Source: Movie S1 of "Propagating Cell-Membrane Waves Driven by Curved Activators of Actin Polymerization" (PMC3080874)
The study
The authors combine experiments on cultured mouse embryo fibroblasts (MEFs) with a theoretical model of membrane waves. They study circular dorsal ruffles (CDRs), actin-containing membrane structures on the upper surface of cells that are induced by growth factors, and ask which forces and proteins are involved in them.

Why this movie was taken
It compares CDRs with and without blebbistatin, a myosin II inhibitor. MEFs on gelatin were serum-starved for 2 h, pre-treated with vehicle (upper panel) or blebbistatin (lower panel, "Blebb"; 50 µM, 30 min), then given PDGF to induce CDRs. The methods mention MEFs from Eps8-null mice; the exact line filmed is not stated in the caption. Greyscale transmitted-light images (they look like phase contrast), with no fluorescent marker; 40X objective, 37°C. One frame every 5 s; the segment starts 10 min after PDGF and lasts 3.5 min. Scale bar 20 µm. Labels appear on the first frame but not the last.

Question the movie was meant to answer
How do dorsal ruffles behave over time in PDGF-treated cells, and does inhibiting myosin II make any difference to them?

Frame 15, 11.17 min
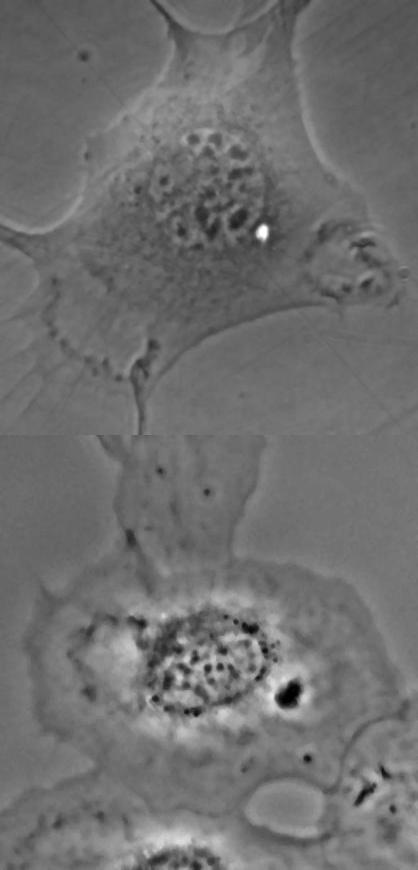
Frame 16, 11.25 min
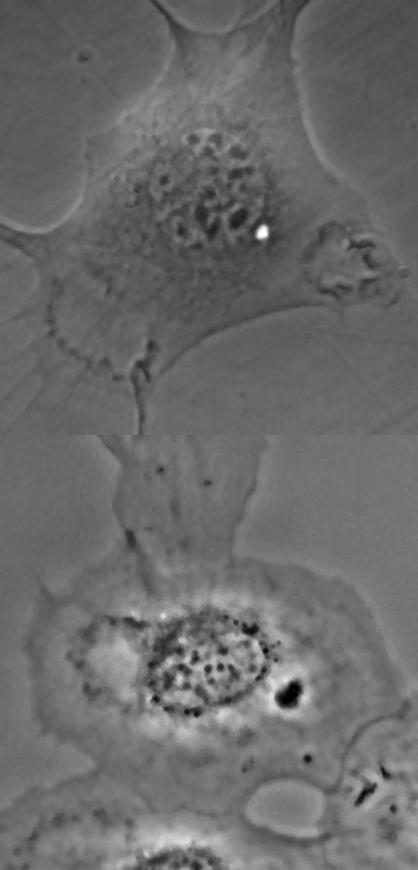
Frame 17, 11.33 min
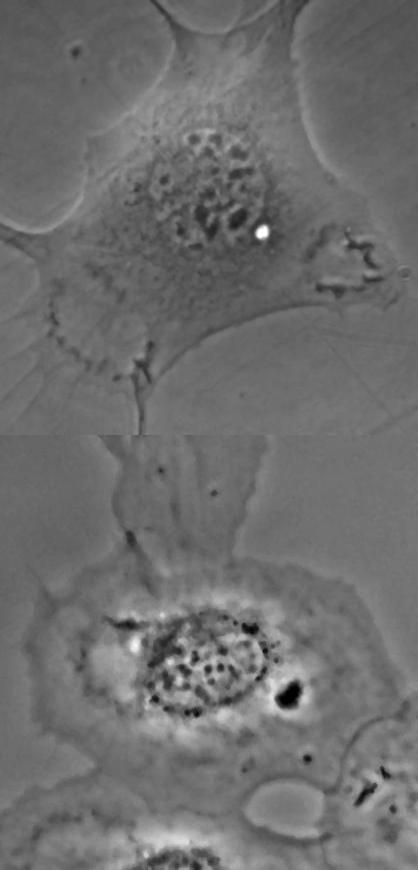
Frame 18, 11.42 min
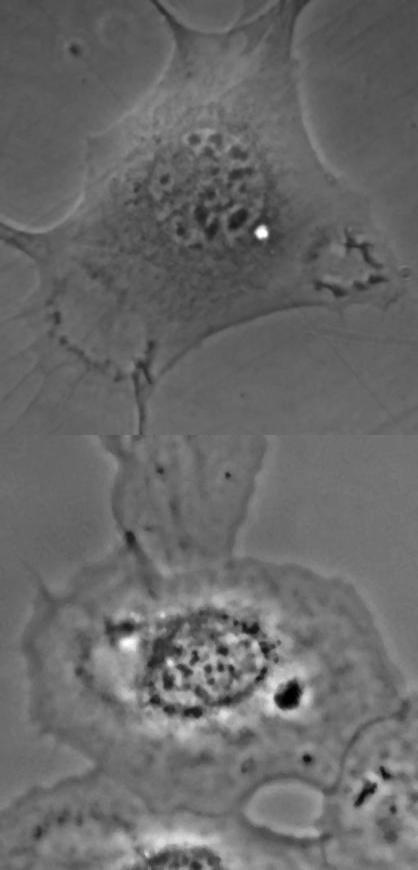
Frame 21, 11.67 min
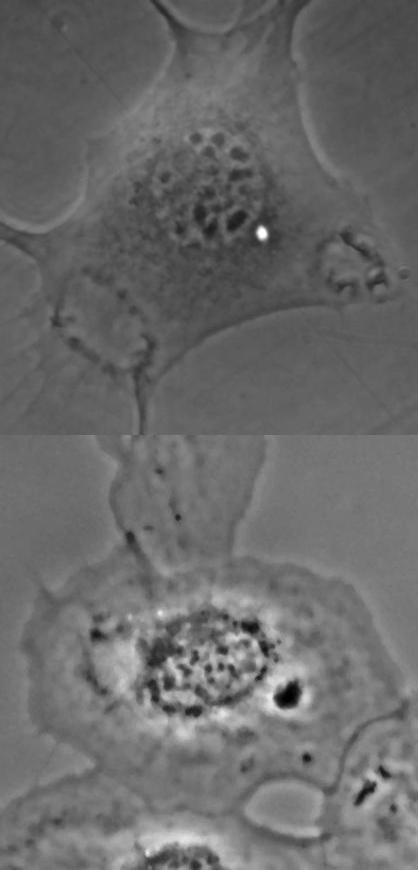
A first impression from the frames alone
Persistent bright points are laid down one after another along the nuclear edge, following the withdrawing ring. A first round bright point is visible by about 11.17 min near where the curled fold met the nucleus. Others follow along the same edge by about 11.58 and 11.83 min, and the brightest by about 13.00 min, where the last pale area closed. Their order follows the ring's withdrawal, and most then persist and barely move. CDRs are known to produce macropinosomes, usually pictured at final closure. Here a patchy ring may pinch off several vesicles along its path, each at a partial closure. The identity of the points is inferred.

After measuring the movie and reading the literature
A closing surface ring leaves bright vesicle-like dots
In one fibroblast treated with a myosin blocker, at least four round bright dots about 1 µm wide collect on the side of the nucleus where a ring-shaped ruffle shrinks; two can be seen to form from nothing, a minute apart, and they look like small fluid-filled vesicles, but no dye was used to prove it.

Two things limit this finding. No fluid dye or vesicle marker was used, and only one ring in one treated cell was seen to finish closing. The idea that each dot marks its own partial closure was tested and came out mixed.

A circular dorsal ruffle is a ring of folded membrane on a cell's upper surface. When it collapses, the cell usually swallows fluid in vesicles called macropinosomes. The first reader saw bright dots appear one after another beside the nucleus as a ring withdrew.

The dots are real. Drift is under a pixel, and four main dots 1-1.7 µm wide can be followed. An automatic search found six lasting dots around the nucleus, all six on the ring side. Only two have a clean birth. P3's site is empty until frame 21 and bright by frame 23. P4's is empty until frame 33; then a pale patch in the closing ring narrows from 2.2 to 1.2 µm. The two births are about a minute apart.

Other measurements count against the tidy story. The first dot is already compact at about 10.5 min, with a bright halo before it. The second has specks nearby from frame 14. Weak spots were present on this side from the start. A fifth dot breaks the order. Three dots travel 2-3.4 µm rather than staying put, while the cell hardly moves.

The dark fold crossed P2's and P3's sites just before they stood alone, unlike all but about 5-6% of nearby places. P1 and P4 do not pass that test, and P2 weakens with an earlier birth. A large flash at frames 17-19 ended 2 µm from where P3 soon appeared, so one collapse may have produced several dots. In a neighbouring treated cell a bright point came and faded without ring closure. Neither vehicle ring had resolved by the end, so nothing links the dots to blebbistatin.

The paper says rings enclose to generate a vesicle; its Figure 1A shows these dots without comment, and supplementary Figures S1 and S4 do not follow them. The nearest paper opened scored phase-bright macropinosomes leaving ruffles in PDGF-treated mouse fibroblasts. Another reports several from one ruffle area.

Verdict: real dots, most likely ordinary macropinosomes. What is left as new is small: the timed positions of several dots along one ring in one cell. How they pinched off is untested.

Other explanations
1. Existing vesicles or droplets carried in, exposed or refocused (about 20%). For: P1, P2 and P5 have earlier bright material nearby; the ring side is crowded from frame 1; three dots move; Laplacian variance in the nucleus varied from 63 to 114, so focus is not perfectly constant. Against: P3 and P4 sites are empty beforehand; DoG sd of the nucleus (11.2-12.2) and right rim (9.7-11.3) changes little.
2. One collapse making several dots. The large flash of frames 17-19 was centred at (122,643) in frame 19 and P3 appears at (122,633), 2 µm away, 3-4 frames later, so P3 may be its remnant. About 20% that P2, P3 and P5 share that one event; it still implies macropinosomes, so it overlaps the main explanation.
3. Optical halo of folded membrane (about 5%): fits the flash, not dots lasting 20 frames after the fold left.
4. Blebbistatin precipitate or debris (under 5%): aggregates are known above 10 µM (PMC4886532, abstract only) and the dose was 50 µM; P4 condensing in place argues against.
5. Noise or drift: excluded for the dots themselves.

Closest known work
Nearest: PMC4689489 (opened). PDGF-stimulated mouse fibroblasts in phase contrast, one image per 10 s; macropinosomes scored as circular phase-bright organelles leaving circular or peripheral ruffles, then moving to the nucleus. Same stimulus, imaging and appearance. Left as new: only the timed positions of several dots along one ring, in a blebbistatin-treated cell.
PMC8355319 (opened): one ruffle area frequently made multiple macropinosomes in macrophages, near the base of larger ruffles.
PMC5481797 (opened): contracting CDRs yield one or more macropinosomes at the final collapse.
PMC4172730 (opened): phase movies, macropinosomes on CDR closing.
PMC11507850 (opened): review, collapse to a focal point then macropinosomes.
PMC4289068 (opened): no matching passage.
PMC4886532 (not opened, abstract): blebbistatin aggregates.
PMC3082178: not available.

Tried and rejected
Drift as the cause (rejected). Equal dots round the whole nucleus (not so at DoG 20-25; a few weak ones at 15). Fold passing before every birth (only P2 and P3 stand out). First fold test used sites picked by eye; repeated with automatic tracks, it weakened slightly. First all-peak linking was swamped by nuclear mottling. Backward tracks before birth wander and were not used. My earlier statement that the frame 17-19 flash left no dot is withdrawn: P3 may be its remnant.

